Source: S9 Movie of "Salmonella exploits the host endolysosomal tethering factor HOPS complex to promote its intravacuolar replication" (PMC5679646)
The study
Salmonella Typhimurium lives inside host cells in a membrane-bound compartment, the Salmonella-containing vacuole (SCV). The authors deplete subunits of HOPS, a host complex that tethers late endosomes and lysosomes before they fuse, and test what this does to the infection.

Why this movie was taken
It is the control for a comparison with cells depleted of the HOPS subunit Vps41. RAW264.7 mouse macrophage-like cells stably carrying a control (non-targeting) shRNA were loaded before infection with Alexa Fluor 647-dextran, a fluid-phase tracer used to label lysosomes (shown red), then infected with GFP-expressing Salmonella (green). Live confocal imaging, single panel, at 10 hr post infection; one image every 3 s, 200 frames, about 10 min (clock printed top left, apparently partly cut off). No scale bar is visible. A white arrow is drawn near the green signal; the movie caption does not explain it.

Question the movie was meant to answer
In control macrophages, where is the preloaded dextran relative to the bacteria, and how do the dextran-labelled compartments behave around them over time?

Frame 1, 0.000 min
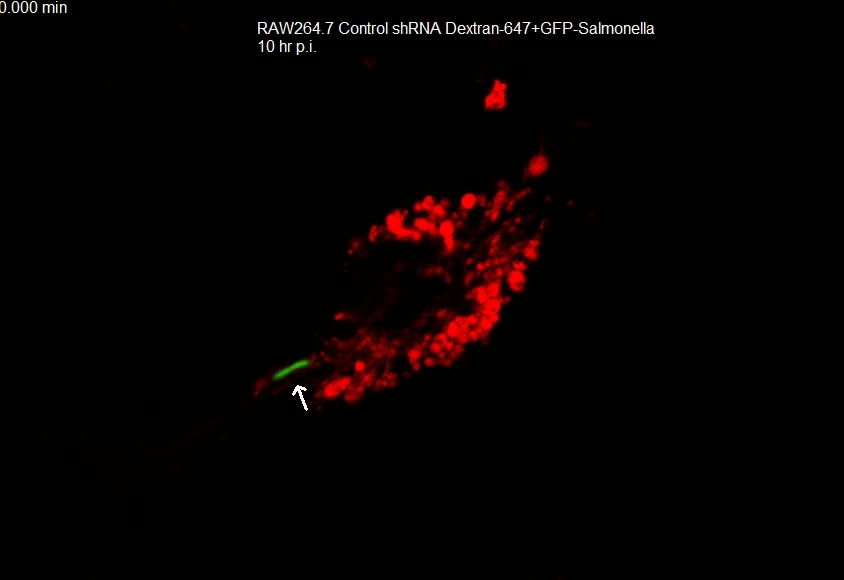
This macrophage took up dextran before infection and, having no way to digest it quickly, has stored it in its late endosomes and lysosomes, so the tracer reports where their fluid contents are. Dextran fills crowded round vesicles and fainter, thin streaks, probably tubular lysosomes, around a dark central region that is probably the nucleus. Macrophage lysosomes normally ride microtubules and repeatedly kiss, fuse and split, with HOPS tethering them to late endosomes before SNAREs drive fusion.

Salmonella exploits this traffic. In other work, its SPI-2 secretion system injects effectors such as SifA, which recruit late endosomal and lysosomal membrane to the vacuole and draw it into tubules, supplying membrane and probably nutrients. This control, with HOPS intact, asks whether dextran reaches the bacteria's surroundings.

At 10 hours, GFP marks one long rod, either a single elongated bacterium or two end to end, at the base of a tapering cell extension, away from most of the lysosomes. Weak dextran signal lies near both its ends, and a faint thread continues along the extension. The vacuole membrane is unlabelled, so one optical slice cannot separate dextran inside the SCV or its tubules from lysosomes close by; contact or transfer will have to be judged from their movement.

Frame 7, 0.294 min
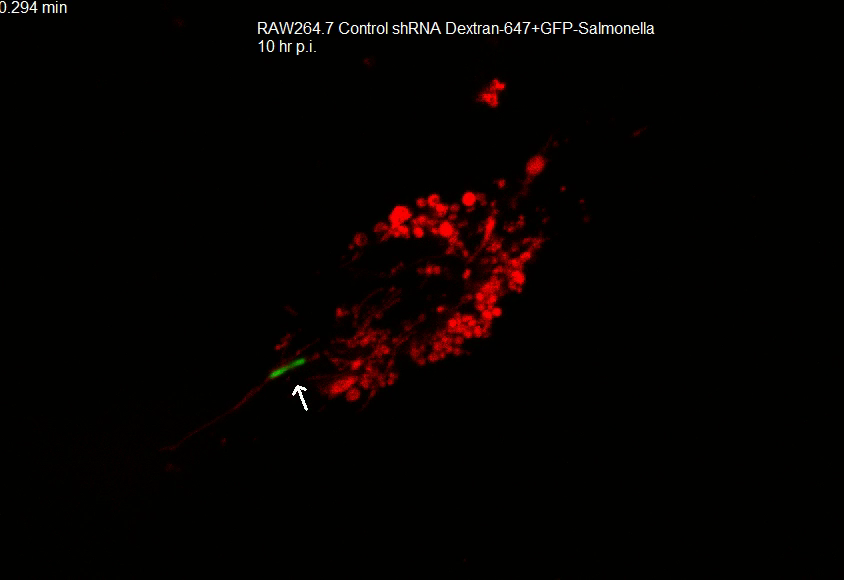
A dextran tubule runs from the bacterium's outer pole down the cell extension, and it was probably there from the start. The broad, faint band seen first narrows to about half its width over these 18 seconds, while its total signal at first barely changes, and fine tubules across the dark central region sharpen with it. This fits the cell coming into focus, so growth of the tubule is not shown. Salmonella-induced tubules are known to carry fluid tracer like this, but an ordinary tubular lysosome passing the SCV would look the same.

The small dextran patch at the same pole behaves differently. It is drawn out within 3 seconds; then a separate compartment appears beside the rod's outer half and drifts past it toward the cell body. This is probably the same lysosomal carrier passing the SCV without staying, as expected of motor-driven traffic.

Elsewhere, a dextran compartment shows a rounded head with a long trailing tail, a shape expected when motors pull on membrane. The bacterium holds almost still until the last 3 seconds, when it shifts outward by about a fifth of its length. Dextran is close to both its poles, but entry into the SCV is not shown.

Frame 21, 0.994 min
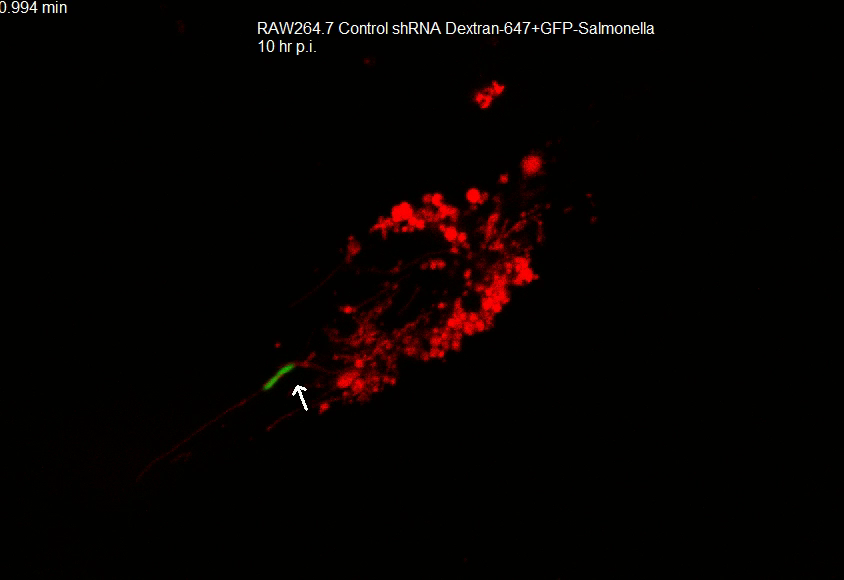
The macrophage appears to shed a dextran carrier from the SCV-associated tubule and bring it back toward the cell body. About 15 seconds in, a side branch shows on the outer tubule; within another 10 seconds it is a free, curved segment nearly a rod length long. Over the next 15 seconds it travels inward by more than a rod length and lines up with a round vesicle at the edge of the neighbouring lysosome cluster. Fission followed by dynein-driven return would explain this, although a passing carrier that briefly overlapped the tubule would look similar.

The outer tubule itself persists, and in the last 15 seconds or so its visible tip reaches nearly one rod length farther out. It stays in line with the bacterium as the rod tilts, shifts outward by about half its length, mostly in the first 20 seconds, and then partly slips back. That fits a physical link to the SCV or a shared microtubule, with the SCV gently pulled by motors or by movement of the extension.

At the inner pole, dextran threads change direction from frame to frame, and one now runs toward the nearest lysosome cluster. This could be a route for lysosomal fluid, but overlap in one optical slice would look similar. Tubules also cross the dark central region and leave a vesicle beside it, so tubulation is cell-wide, not proof of SCV-specific tubules.

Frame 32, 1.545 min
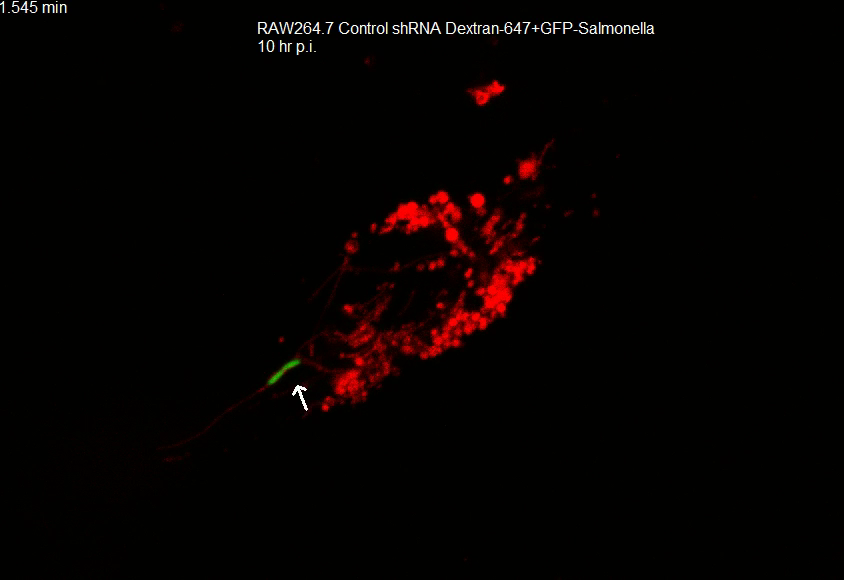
The lysosomal network is linking up toward the bacterium's inner pole. Midway through the interval, the round dextran vesicle beside the dark central region extends a second thin tubule toward the SCV, which by the end nearly reaches it; the tubule that crosses the dark region toward small vesicles persists. At the inner pole, one thread still leads to the nearest lysosome cluster while another now arches up toward the more distant lysosomes. The rod thus sits where several dextran tubules converge, probably because motors pull them along shared microtubules. HOPS-dependent fusion could connect them, but no junction or transfer of dextran is resolved.

The carrier that had moved inward along the extension disappears at the round vesicle on the edge of the neighbouring cluster within about 6 seconds. It probably merged with that vesicle or was pulled in beside it, though loss of focus cannot be excluded; either way, dextran is moving from the extension back to the lysosomes.

The outer tubule stays attached in appearance, but bends and loses some of its visible length late on, so its earlier reach was not steady growth; it may be retracting, or its tip may have left focus. Its persistence still favours a physical link to the SCV.

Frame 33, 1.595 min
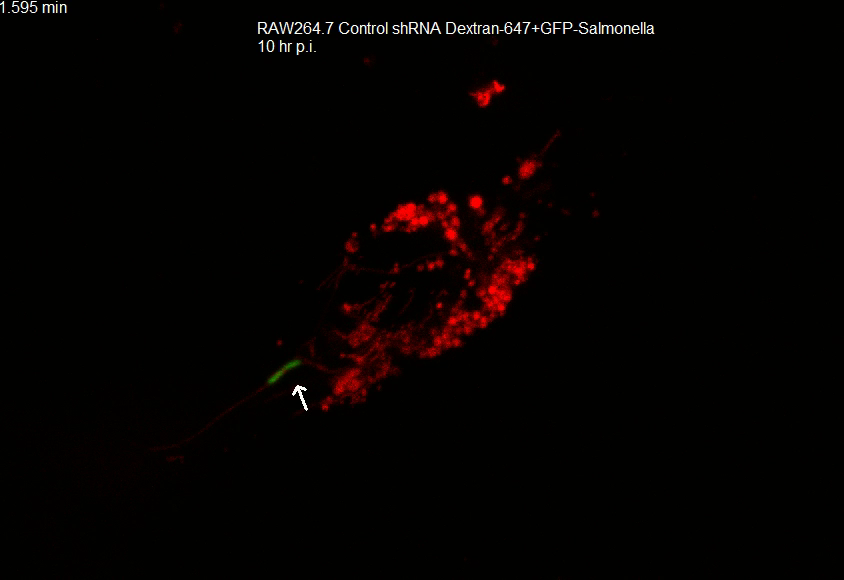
Over these 3 seconds the macrophage keeps the same layout of lysosomes around the SCV, and only its finest tubules change. The dextran tubule on the bacterium's outer pole is still in place and again reaches slightly farther down the extension, so the late shortening noted before was probably a brief bend or loss of focus rather than lasting retraction. At the inner pole, the thread to the nearest lysosome cluster holds.

The longer tubule from the round vesicle toward the SCV and the arching thread are fainter. Bacterial GFP and many lysosomes dim too, so a small focal shift is more likely than dextran loss or a broken connection. The vesicle's shorter side branch swings toward the longer one and looks shorter, a rapid change consistent with motor-driven pulling or sliding along microtubules.

Faint dextran signal also seems to follow the rod's flank, as fluid in a tight SCV might, but a tubule pressed alongside would look the same.

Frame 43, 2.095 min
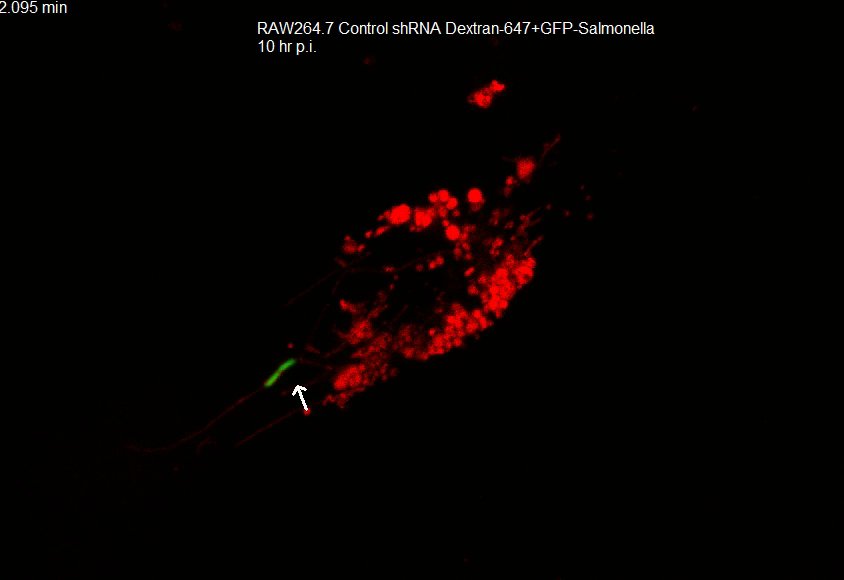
The macrophage is sending a second lysosomal tubule down the same extension as the one at the SCV. A round dextran vesicle leaves the cluster beside the bacterium and creeps outward by about half a rod length, with a thin tubule reaching well ahead of it. That shape fits plus-end-directed pulling, probably by kinesin on parallel microtubules. Because this tubule lasts most of the 30 seconds without touching the bacterium, persistence alone is weaker evidence for an SCV link than I suggested.

The SCV-associated outer tubule reaches farther early on and then holds, though some of this gain came with the return of focus. GFP and dextran brightened within 6 seconds, supporting a focal cause for the earlier dimming.

The inner pole is less stable: the arching thread breaks up into a short separate piece, and the thread to the nearest cluster becomes faint. The vesicle's side branch ends up longer, pointing away from the nuclear region. Contacts with lysosomes are thus repeatedly remade, but no dextran transfer is resolved.

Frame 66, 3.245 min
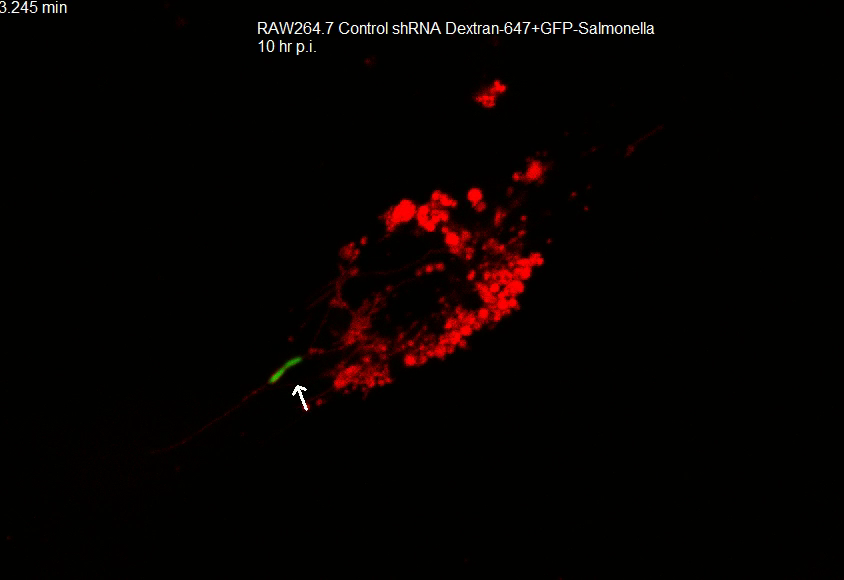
The macrophage withdraws tubules from the extension while keeping lysosomes joined up on the SCV's inner side. The second tubule lasts about 25 seconds more, its tip briefly hooking up toward the SCV's tubule, then shortens steadily for over 30 seconds until only its base remains, with small dextran spots. GFP and lysosome signal hold meanwhile, so this is retraction, probably dynein-driven, rather than loss of focus. The SCV's outer tubule also shortens, by about half a rod length, but outlasts it, so persistence regains some weight as evidence for an SCV link.

At the edge of the dark central region, the branched vesicle stretches into a thicker, curved tubule and over roughly 30 seconds forms a continuous-looking bridge to the cluster nearest the nucleus. The bridge curves round a round, dextran-free space about half a rod wide, perhaps an unlabelled vacuole. HOPS-dependent fusion could join the bridge, but overlap remains possible.

The strand from the branched vesicle to the dextran at the bacterium's inner pole stays in place for nearly the whole interval, and a thread from that pole now curves back to the same cluster. These are plausible paths for lysosomal fluid to the SCV, although no flow is seen. In the last 10 seconds a tailed compartment leaves the lysosomes on the opposite side and runs outward, so outward traffic is cell-wide.

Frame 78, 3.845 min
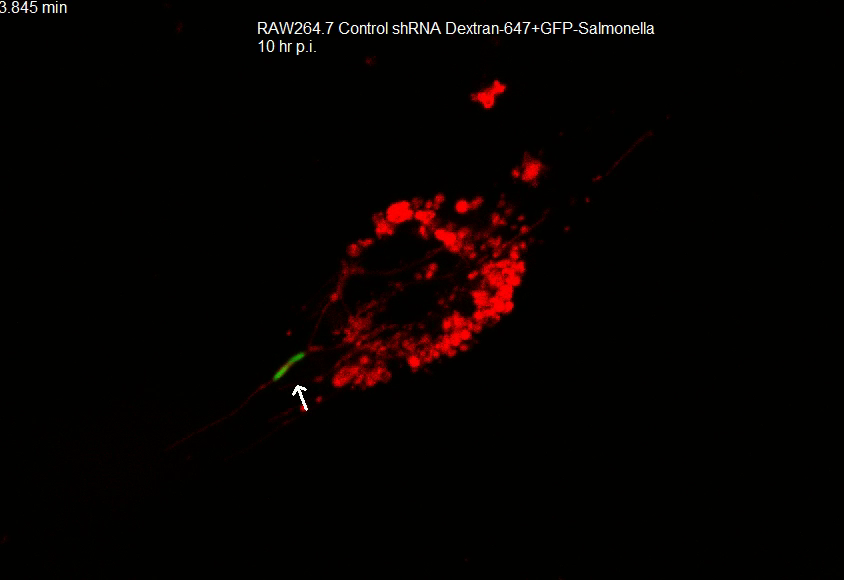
A round space beside the nuclear-side lysosomes, empty of dextran until now, begins to fill with it. It is about half a rod wide and lies roughly a rod length from the bacterium; its signal rises from near background to a faint, even haze over these 36 seconds while the rest of the lysosomes stay equally bright. Repeated fusion of lysosomes with an unlabelled vacuole, a step that needs HOPS in other settings, would do this, though a compartment moving into the optical slice could contribute. The bridge that curves round it thins to a faint remnant.

The strand from the branched vesicle to the bacterium's inner pole, already there, sharpens into a straight, beaded tubule, suggesting tension from motors along a microtubule. The bacterium shifts inward by about a quarter of its length toward it, then eases back slightly. Dextran also shows more clearly along the middle of the rod as it straightens, continuing the line of the outer tubule. Tracer in a tight SCV would look like this, and so would a tubule lying over it.

The parallel tubule grows out again, faintly, along its old track, so tubules reuse the same route. On the opposite side, the tailed compartment slides inward over the last 10 to 15 seconds, consistent with dynein, while a tubule projects outward from the main lysosome mass.

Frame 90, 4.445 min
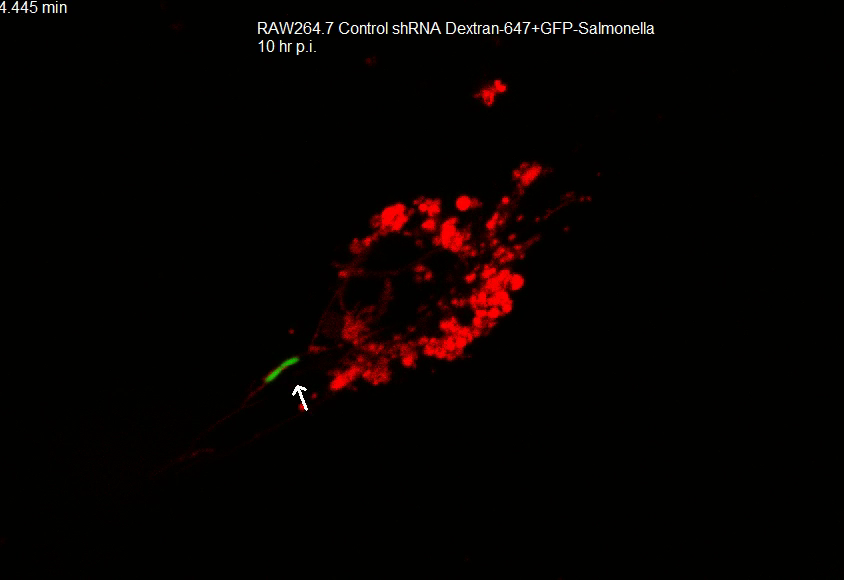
The SCV and the dextran tubule at its inner pole are separating slightly, which tests the link I proposed. The bacterium shifts outward by about a quarter of a rod length late in the interval, while the straight tubule and the bright dextran spot at its end stay put, leaving a visible gap. That tubule therefore probably abutted the SCV, although a connection too thin or dim to see could remain. Dextran along the middle of the rod also fades to a faint flank, which fits an overlying tubule better than a filled vacuole.

The outer tubule first shortens and bends onto a short, thick dextran carrier in the extension, then is seen to reach outward again past it. The parallel lysosomal tubule lengthens and converges at the same place, perhaps because the narrowing extension bundles their microtubules; the carrier may have joined them, but fusion is not resolved.

The round compartment near the nuclear-side lysosomes keeps filling: its dextran signal rises by roughly half while the other lysosomes stay unchanged. Lysosomes here are therefore probably delivering content to a larger vacuole, though not visibly to the SCV. The faded bridge beside it returns as a curved strand. On the opposite side, the tailed compartment travels inward quickly at first, then slows near outgoing tubules, consistent with dynein and kinesin traffic on shared tracks.

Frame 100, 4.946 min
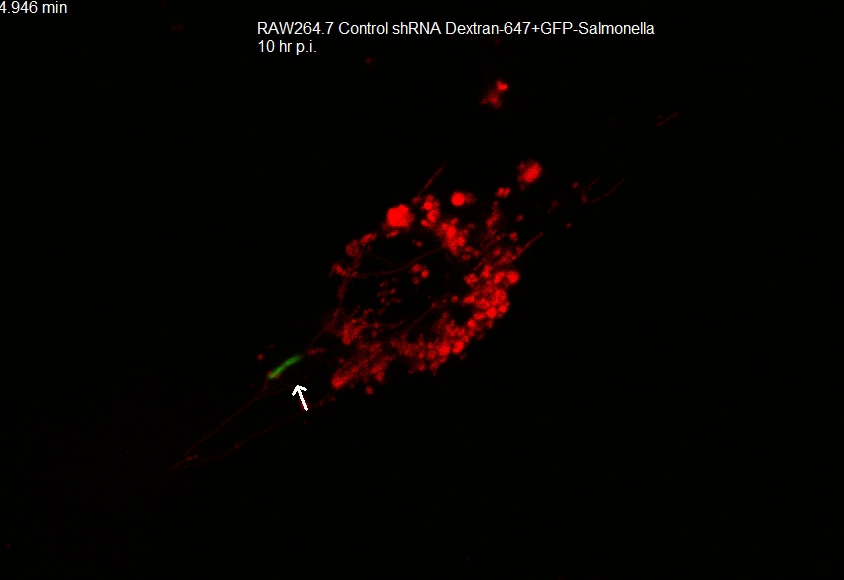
The macrophage extends lysosomal tubules in several directions while the SCV keeps its position in the extension. From midway, a straight dextran tubule grows outward from the lysosomes on the far side of the dark region, lengthening over about 10 seconds. Such directed growth fits kinesin pulling membrane toward the periphery, and thin outgoing tubules also appear on the side opposite the SCV.

The bacterium slips slightly back inward, narrowing the gap to the dextran at its inner pole, now a short streak, but contact is still unresolved. The outer tubule stays at the SCV and again meets the parallel one farther out. In the last few seconds a thin strand from the side of the nearby lysosome cluster runs along the rod's flank and meets the outer tubule just beyond the outer pole. So part of that tubule's dextran could come from a lysosomal tubule bypassing the SCV.

A small dextran vesicle beside the SCV moves outward by about one rod length, passing the bacterium without visible fusion, so proximity alone does not mean delivery.

The curved strand near the dark region gives way to a few puncta, possibly by fission. However, GFP and most lysosomes dim in the last frames, so a focal shift could explain this.

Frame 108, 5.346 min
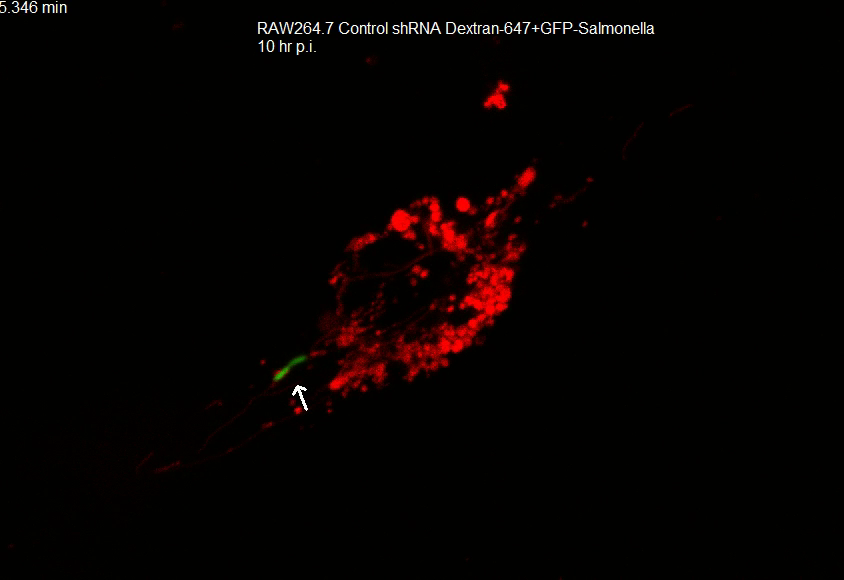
The macrophage now runs a second dextran strand past the SCV. It comes from beside the nearby lysosome cluster, follows the rod's flank at a small distance and joins the outer tubule just beyond the outer pole, and this Y shape lasts through the interval. The outer tubule may therefore be, at least in part, a lysosomal tubule that bypasses the bacterium; a true branch and two tubules on one microtubule would look alike.

At the junction a small bright vesicle appears within about 6 seconds and moves outward with a thin tubule leading it, as kinesin-driven carriers do. Over the same time the SCV's tubule and the parallel one come apart farther out. The parallel one carries a thicker dextran segment at its end, so their earlier meeting was probably overlap or brief contact, not lasting fusion.

The bacterium slips slightly farther inward, almost closing the gap to the dextran streak at its inner pole. The rod is kinked at the dip in its middle, with a dimmer inner half, which fits two bacteria end to end or one dividing, though tilt contributes.

The straight far-side tubule shortens and is gone after about 15 to 18 seconds. A large peripheral lysosome elongates in line with an inward-pointing tubule, as expected if motors are stretching it, and the long tubule across the dark region persists, so turnover is selective.

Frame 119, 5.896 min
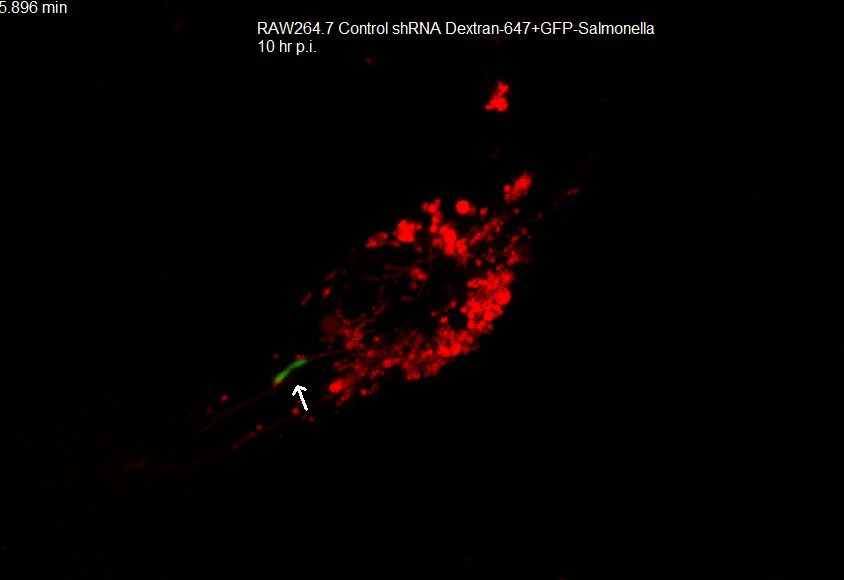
The macrophage pulls on the tubules at the SCV's outer pole while dextran comes back into contact with its inner pole. Early on, the outer tubule bends into a sharp kink for about 15 seconds, with a short dextran fragment touching the bend, then straightens, as if motors or a contact tugged it sideways. While kinked, it runs smoothly into the strand along the rod's flank, and only a short stub reaches the pole. This supports a tubule passing beside the SCV at least as well as one growing from it; later the line again appears to end at the pole.

The bacterium moves outward by about a quarter of its length and returns within the interval. About 12 to 15 seconds in, the dextran streak meets the inner pole, and by the end a thread runs from that pole to the nearby lysosomes. This is a plausible route for delivery, but dextran moving into the SCV is not resolved.

The round compartment near the nuclear-side lysosomes gains about 40% more dextran signal, so it is probably still receiving lysosomal content. Beside it, the branched vesicle's descending strand fades, the vesicle gives way to small puncta, and the tubule across the dark region loses its connection on that side, by fission, retraction or loss of focus. On the opposite side, a peripheral tubule slides inward over the last 12 seconds or so, consistent with dynein.

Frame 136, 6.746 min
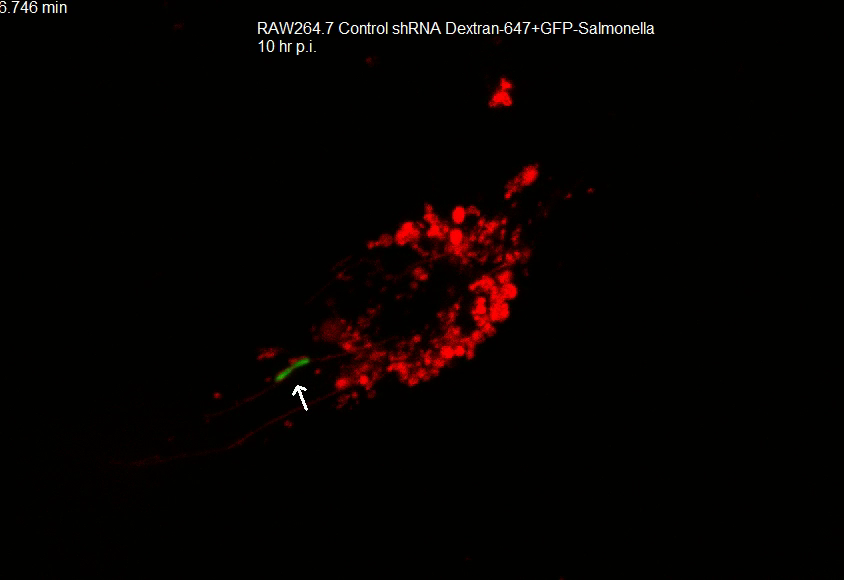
The macrophage keeps dextran compartments at both SCV poles while smoothing the neighbouring lysosomal path into one long tubule. Over the interval, the beaded parallel tubule becomes a thin, nearly continuous line from the lysosome cluster beside the bacterium far down the extension, and most of the small vesicles along it are gone. Beads fusing, or fluid spreading as motors stretch the membrane, could explain this, but vesicles leaving the optical slice could too. The SCV's outer tubule remains separate from it.

The bacterium barely moves, and the thread at its inner pole persists, now appearing to continue deeper among the lysosomes. A small dextran patch stays against that half of the rod, while an elongated compartment appears beside the outer half in the last 10 to 15 seconds and remains without visible fusion. Sustained contact is therefore better supported than delivery into the SCV.

Near the nucleus, a thin tubule along the cell margin appears midway and then fades, as does much of the strand across the dark region, so turnover there remains faster than at the SCV.

